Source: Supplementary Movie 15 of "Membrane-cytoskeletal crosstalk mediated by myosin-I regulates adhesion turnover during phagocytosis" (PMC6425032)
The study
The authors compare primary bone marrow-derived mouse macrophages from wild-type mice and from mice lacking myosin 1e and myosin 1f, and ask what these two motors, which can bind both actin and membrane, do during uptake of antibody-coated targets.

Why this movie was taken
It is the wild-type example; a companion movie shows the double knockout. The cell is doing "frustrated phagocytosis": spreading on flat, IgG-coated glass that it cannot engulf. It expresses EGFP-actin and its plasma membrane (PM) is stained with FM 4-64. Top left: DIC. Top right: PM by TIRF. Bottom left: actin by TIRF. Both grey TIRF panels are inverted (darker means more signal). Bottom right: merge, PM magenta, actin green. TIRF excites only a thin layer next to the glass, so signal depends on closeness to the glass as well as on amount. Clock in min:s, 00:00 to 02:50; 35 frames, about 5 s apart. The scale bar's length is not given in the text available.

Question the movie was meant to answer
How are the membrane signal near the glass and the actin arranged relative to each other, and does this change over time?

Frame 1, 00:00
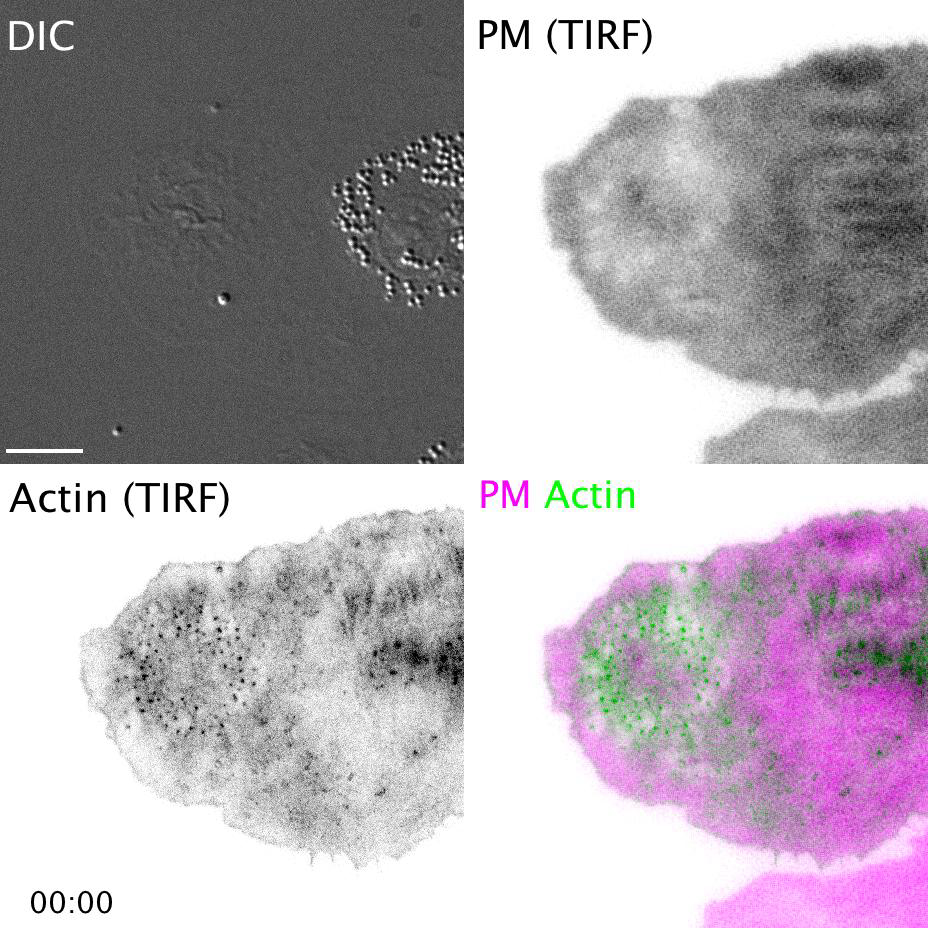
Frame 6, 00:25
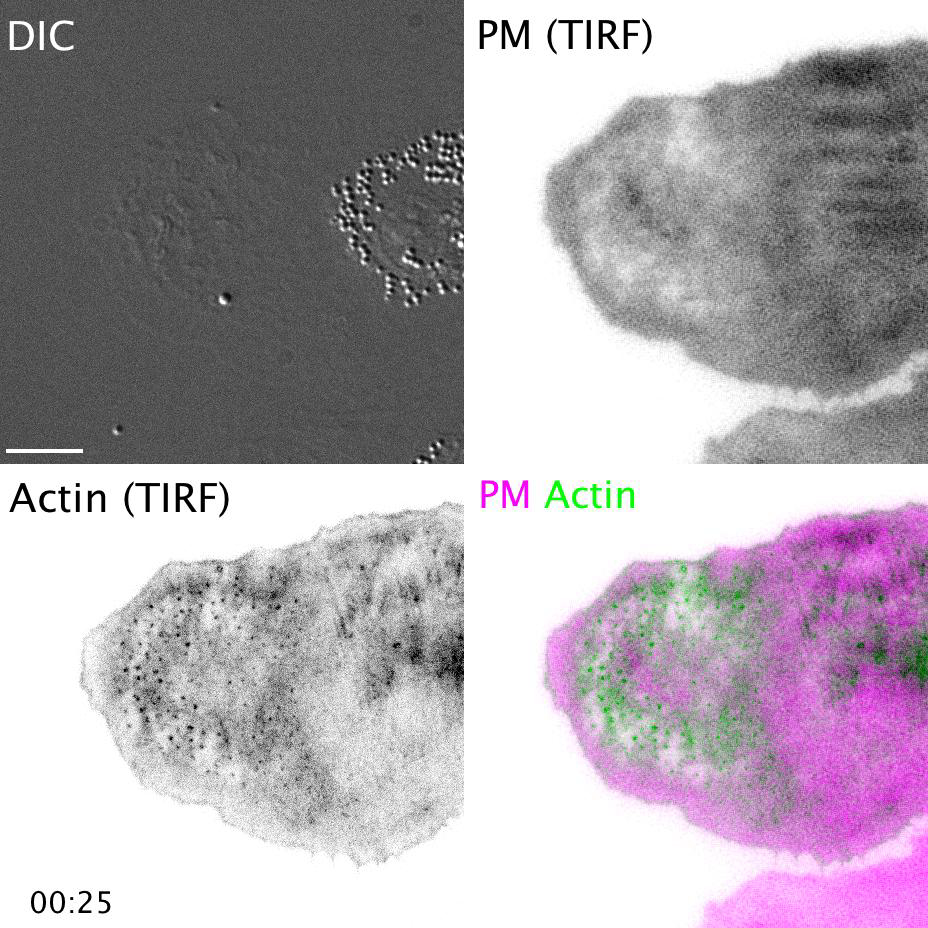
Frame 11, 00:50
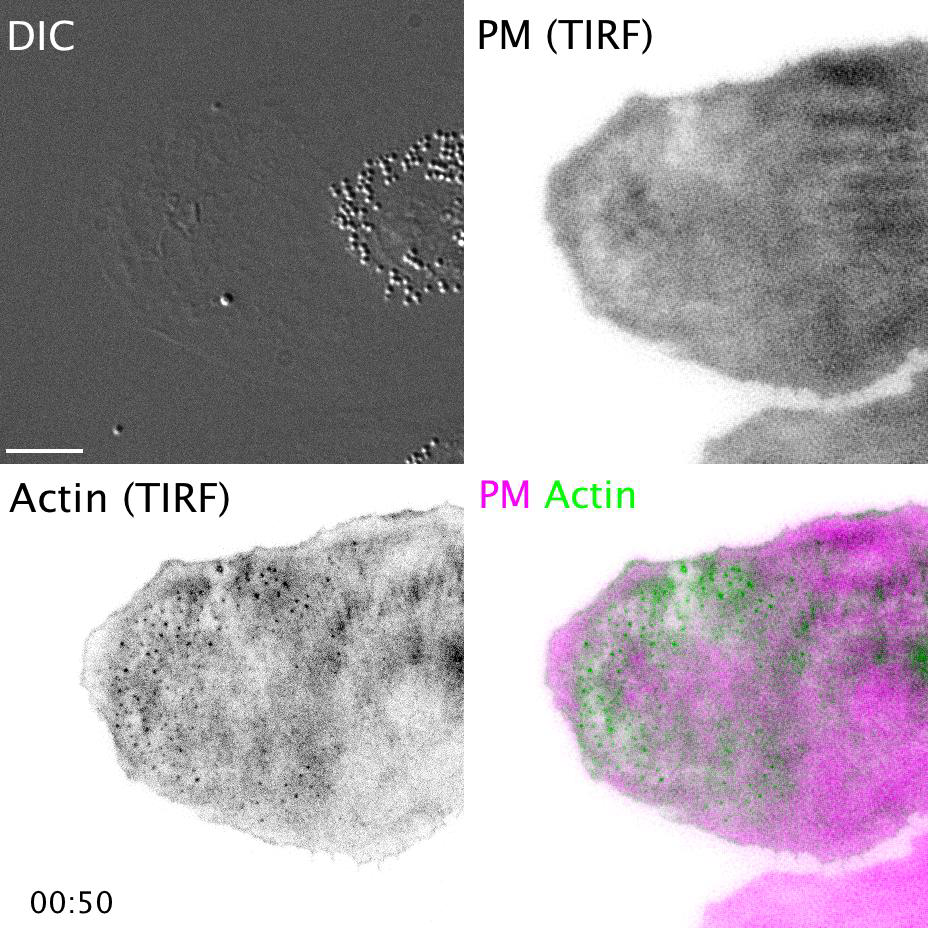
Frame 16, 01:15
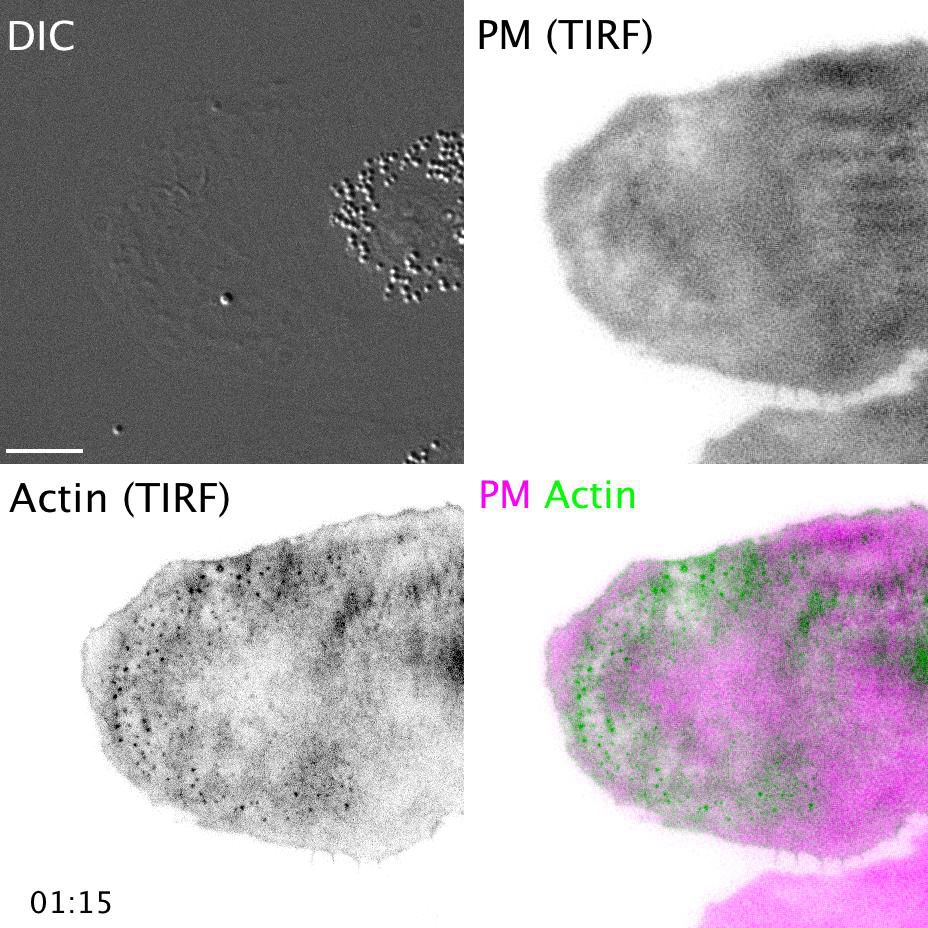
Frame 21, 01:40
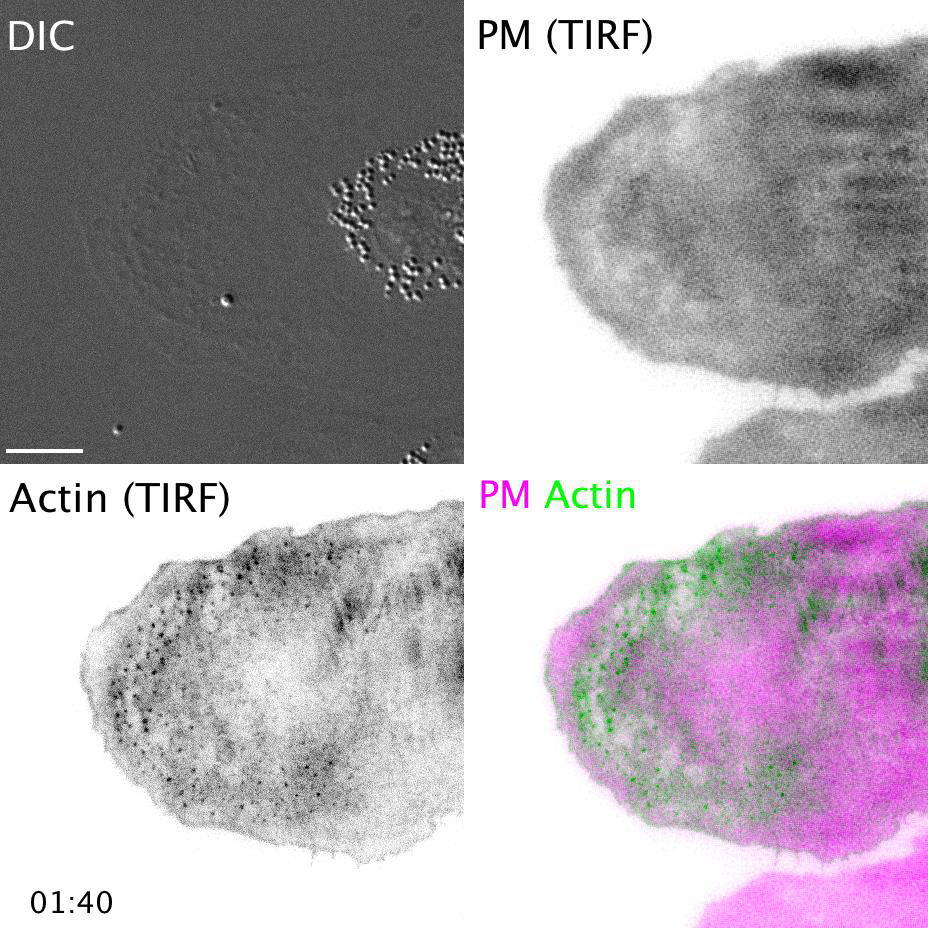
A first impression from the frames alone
FM 4-64 is weak in a zone around groups of actin puncta, and this zone follows puncta density rather than total actin. Seen: FM 4-64 is weak over the whole puncta-rich ring at 00:00 and strong in its centre and in the outer rim. As puncta leave the rear arc (frames 1-11), membrane signal recovers although diffuse EGFP-actin there hardly changes. In the core, FM 4-64 stays strong while diffuse actin falls by about half (frames 11-16). There is almost no extra dip at single puncta, and sparse puncta at 00:50 lie in near-normal signal. Inference: the ventral membrane may respond collectively to a field of podosome-like puncta, for example by lifting as a sheet between them or through lower membrane folding under local tension. A collective threshold would be more informative than simple exclusion of membrane by actin cores. Myosin 1e/1f could couple the two layers, but this movie does not test that.

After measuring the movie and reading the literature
Membrane dims near glass where actin dots crowd
In one macrophage spreading on antibody-coated glass, the membrane signal at the glass falls in a graded way as small actin dots crowd together and recovers as they leave; the paper already reports the dimming as membrane lifting, and nothing here requires a collective switch.

Height was not measured and only one wild-type cell is available, so lifting and any role of the myosins remain untested here.

When a macrophage spreads on IgG-coated glass it makes fields of podosome-like actin puncta. The first reader saw FM 4-64 weaken over such fields, following puncta rather than total actin, and suggested a collective response.

The main pattern is real in this cell. Membrane signal is lower where puncta are denser in 35 of 35 frames, and over time in 34 of 36 tiles; density beats diffuse actin in 26 of 36 tiles. Pooled r is -0.61 against -0.30, and time-shifted data do not reproduce it. As puncta leave the rear arc, membrane signal rises from 0.63 to 0.80 of the median at constant diffuse actin; in the core it holds while diffuse actin falls from 63 to 36.

Limits: the original centre keeps near-normal membrane with many puncta, and a patch by the upper edge stays dark with few. The independence from diffuse actin weakens if EGFP bleeds into the membrane channel (partial r -0.08 to -0.45).

The response looks graded. Compared with the same sites 10 frames away, isolated puncta dip by 2.85% (n=183) and crowded ones by 0.80% (n=495). A linear dose predicts held-out tiles nearly as well as a sigmoid, which is slightly ahead, and better than any step.

In dense fields, between-puncta EGFP-actin and membrane share dark pockets (r = 0.62, 34 of 34 frames in the densest zone), absent where puncta are sparse. They vanish where puncta leave and appear where puncta arrive, but otherwise stay in place for at least 75 s, and little correlation remains once the static pattern is removed. So the pockets need a puncta field but do not follow individual puncta, which goes against simple summing. Two dyes dimming together suggests the surface left the evanescent field; local loss of cortical actin is an alternative.

The one dKO cell lacks such pockets but has almost no equally dense fields (3 frames), and keeps a 1.5-2% dip at actin peaks. This is milder than the paper's 'no lifting', and one cell cannot contradict its average of 102 adhesions.

The source paper already reports reduced membrane signal around adhesions: the movie legend, Fig. 7e with several puncta per raised area, Fig. 7f, apparently this cell, and Fig. 7h. Density, crowding and pockets were not found there or in the podosome papers opened. This is mostly the paper's own result with a modest one-cell extension.

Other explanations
1. Collective threshold or sheet-like response: about 15%, raised because pockets are stable and switch with the puncta field and the best sigmoid is marginally ahead. Against: graded dose, dips at isolated puncta, concave dose with bright puncta.
2. Less membrane folding or FM 4-64 exclusion: about 10%. Could dim PM alone; EGFP-actin dims in the same pockets. The paper states that TIRF plus epifluorescence placed the loss at the ventral surface, but I saw no panel of it.
3. Optical cause (fade, fringes, bleed-through, fixed debris): about 5-10%. Fade and static pattern are removed in the time tests. Bleed-through would brighten PM at puncta, yet fine-scale PM there is -1.0 for +25 actin counts; pockets survive subtraction of 10% bleed in dense zones (0.29 and 0.51) and weaken at 20% (0.14 and 0.37). Bleed hiding a deeper central dip is not excluded. Fixed debris could explain pocket stability but not their loss when puncta leave.
4. Total or diffuse actin excludes membrane: under 5%; partial r -0.09 without bleed correction, growing if bleed is large.

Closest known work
Nearest: PMC6425032 (source, opened). Same effect, probably the same cell; it averages single adhesions. Left as new: density against diffuse actin over time, dip size against crowding, and shared pockets, all in 1 WT cell.
PMC7070051 (opened, passages): the podosome core is the closest contact by interference reflection and the surrounding membrane invaginates; fibroblasts on RGD bilayers, and PM signal rises around the core.
PMC9329332 (opened, passages): phagocytic podosome actin extends about 20 nm below the cortex; no membrane map against density found.
PMC9253342 (opened, passages): macrophage podosomes protrude the basal membrane; filaments between cores may be lifted off it.
PMC9189428 (opened, passages): monocyte indentation not explained by summing single podosomes; measures substrate, not membrane.
PMC13142426 and PMC8585483 (opened, passages): myo1e/f and phagocytic podosomes or teeth; no lifting measurement in the passages found.
PMC12111861 (opened, passages): review of actin waves in frustrated phagocytosis; no height-density relation in passages read.

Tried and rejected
- Threshold: step and sigmoid fits, stricter detection, additive simulation; none required it.
- My earlier claim that crowded puncta have no dip: rejected by the same-site control.
- My earlier claim that pockets are summed single-punctum dips: not supported, because they stay in place.
- Pockets as noise differences between zones: next-frame repeatability is 0.71 (actin) and 0.68 (PM) even in the sparsest zone, so low signal does not explain r near 0 there. dKO repeatability is also 0.67-0.84 in the two zones with 35 frames.
- Upper-edge dark patch as driver: excluding it changes little.
- dKO static radial average looked equal to wild type (0.95 and 0.956), but PM falls monotonically across the actin ring; the time-matched test was used.
- First pooled radial profile showed no dip because crowded puncta dominate.

